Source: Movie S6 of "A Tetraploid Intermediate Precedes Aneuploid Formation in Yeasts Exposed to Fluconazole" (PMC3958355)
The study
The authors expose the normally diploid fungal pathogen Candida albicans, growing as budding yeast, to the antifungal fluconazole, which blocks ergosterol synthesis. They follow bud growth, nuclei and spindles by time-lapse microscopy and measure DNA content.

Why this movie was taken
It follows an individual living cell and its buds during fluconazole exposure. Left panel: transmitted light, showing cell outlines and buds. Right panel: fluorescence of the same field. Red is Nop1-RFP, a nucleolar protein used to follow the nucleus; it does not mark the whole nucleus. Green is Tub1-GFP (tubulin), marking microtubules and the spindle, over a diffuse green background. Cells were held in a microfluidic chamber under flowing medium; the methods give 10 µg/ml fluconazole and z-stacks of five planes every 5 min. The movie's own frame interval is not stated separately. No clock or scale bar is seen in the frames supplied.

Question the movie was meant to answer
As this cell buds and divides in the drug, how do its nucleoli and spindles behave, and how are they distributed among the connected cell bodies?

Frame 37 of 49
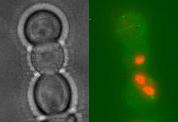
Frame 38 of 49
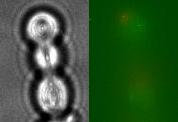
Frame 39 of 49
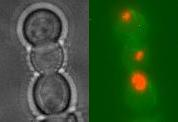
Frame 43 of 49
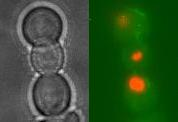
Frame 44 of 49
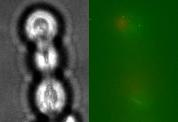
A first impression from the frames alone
The mother's nucleolus separates inside her body, then comes back together at the old-neck end and stays single. Seen: the Nop1 mass becomes a dumbbell (35), then two similar masses still joined by signal (36). They are closer at 37. After one defocused frame there is one large mass (39) that rounds up and never re-splits. The reunion is asymmetric: the mass nearest the old neck stays there, while the far mass moves back toward it and the merged nucleolus settles near that neck. Established: anaphase normally ends with two separate nuclei, and Nop1 marks only nucleoli. Inference: a spindle collapsing before the envelope was cut could return both chromosome sets to one nucleus, as an alternative to stable binucleation or later fusion of two nuclei. The retraction toward one fixed end is the least explained part, and suggests one pole is anchored near the old neck while the other is released.

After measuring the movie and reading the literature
Splitting nucleolus comes back together as one mass
In one drug-treated yeast chain, the oldest cell's nucleolus splits into two lobes and, 10 to 20 minutes later, is again one large mass near the old bud neck; this is the 'mitotic collapse' that the source paper already names, counts and illustrates with this very cell.

Tests that cannot be run come first: this movie has no DNA or envelope marker and no separate planes, so it shows nucleoli re-joining in one cell, not nuclei. The authors ran the DNA and envelope tests in other cells.

In this fluconazole-treated trimera, the mother's nucleolus begins an anaphase-like split that does not last. It is a dumbbell in frame 35, two lobes 15.1 px apart in 36 and 14.0 px in 37. Frame 38 is out of focus. One object is seen in all 10 focused frames from 39 to 49. At 35-37 the two-lobe fit has a third to a quarter of the one-lobe residual; the dip between lobes is gone at 39-40. Summed red is about 48-50k when split and 48k at 39. One measurement goes the other way: after 39 two components still fit somewhat better than one, so touching nucleoli stay possible at about 10%.

Among four other movies, one repeats the reunion. In S4 the mother mass stretches to 38 px, is 24 px a frame later, and stays single at the neck end while tracked. S5, the dikaryon, keeps two mother masses. S3 divides inside the mother and does not rejoin; S2 ends one frame after separation, so says little.

The reader's main inference, that both sets return to one nucleus, is right in kind but is the paper's own conclusion. The legend names mitotic collapse of the bottom nucleus. Figure 5A shows this cell with matching times. Collapse is counted in 14 of 19 trimeras, and the single large nucleus has 4N signal and two poles. Figure S4 makes the proposed envelope test: 58% of 12 never separate and 42% re-fuse. Which applies here is unknown; I lean 60:40 to failed separation. The Discussion suggests spindle misalignment or cross-talk; neither is tested here.

What is left is direction. In S6 the far lobe moved about 9 px and the near lobe about 3 px, and the mass ended about 6 px nearer the neck. Resting near the neck holds for 2 of 2 mothers, S6 and S4, and Figure 4A displays it. The unequal movement is one cell across a blurred frame. The near component moved later, and in S4 the whole nucleus turned and moved toward the neck before closing. An anchored pole is therefore not shown. A pole and envelope marker at 1 min intervals would test it. The event is real, known, and in the source paper.

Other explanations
1. Two nucleoli in a binucleate mother, touching or stacked in height (about 10%). For: projected image; two-component fits remain better after 39; similar total red. Against: single outline in 10 of 10 focused frames; the dikaryon S5 keeps two resolved masses.
2. Re-fusion after full separation (about 40% of the collapse probability). For: 42% of 12 cells in Fig. S4. Against: red bridge at 36-37, weak evidence.
3. One lobe moved to the middle body (under 2%). Against: middle nucleolus area 65 px at 37 and 51 px at 39, mother keeps the red of both lobes.
4. Focus artefact (under 2%). Against: split in 3 consecutive focused frames, single in 10.
5. For the asymmetry: whole-nucleus drift or turning toward the neck, no anchored pole (about 65%). For: the pair turns after 37; in S4 the lobes lie across mid-cell at 26 and along the axis near the neck at 27, so the whole nucleus turned and moved, and the mass centre then changed little from 27 to 28 (y 149 to 147, unregistered).

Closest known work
PMC3958355 (opened; source paper): same event, same cell, named and counted, with envelope and DNA tests in sister cells. Left over: direction of retraction only.
PMC5797091 (opened at passages): int1 sep7 C. albicans trimeras and binucleate cells followed by Nop1; reunion not described in the passages read.
PMC5471349 (opened at passages): fluconazole in Cryptococcus neoformans gives nuclear division inside the mother and higher ploidy; reunion not described in the passages read.
Abstract openings only: PMC3958336 (commentary on the source paper), PMC4767323 (C. albicans nucleoli in filaments).

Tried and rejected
Compartment exchange and focus artefact: rejected. Touching or stacked nucleoli: not excluded, 10%. Late-dividing nucleus collapses: in S6 the middle nucleolus elongates at 33 and the mother's at 35, in dikaryon S5 both at 34, but in Fig. S4 top the nucleus dividing first collapses, so dropped. Signal conservation in S4: not usable, summed green rises from 30k at 27 to 73k at 35, probably from focus or display scaling. Green detail at 35-37: not used to judge spindle breakage, because rings at red edges suggest red/green bleed.

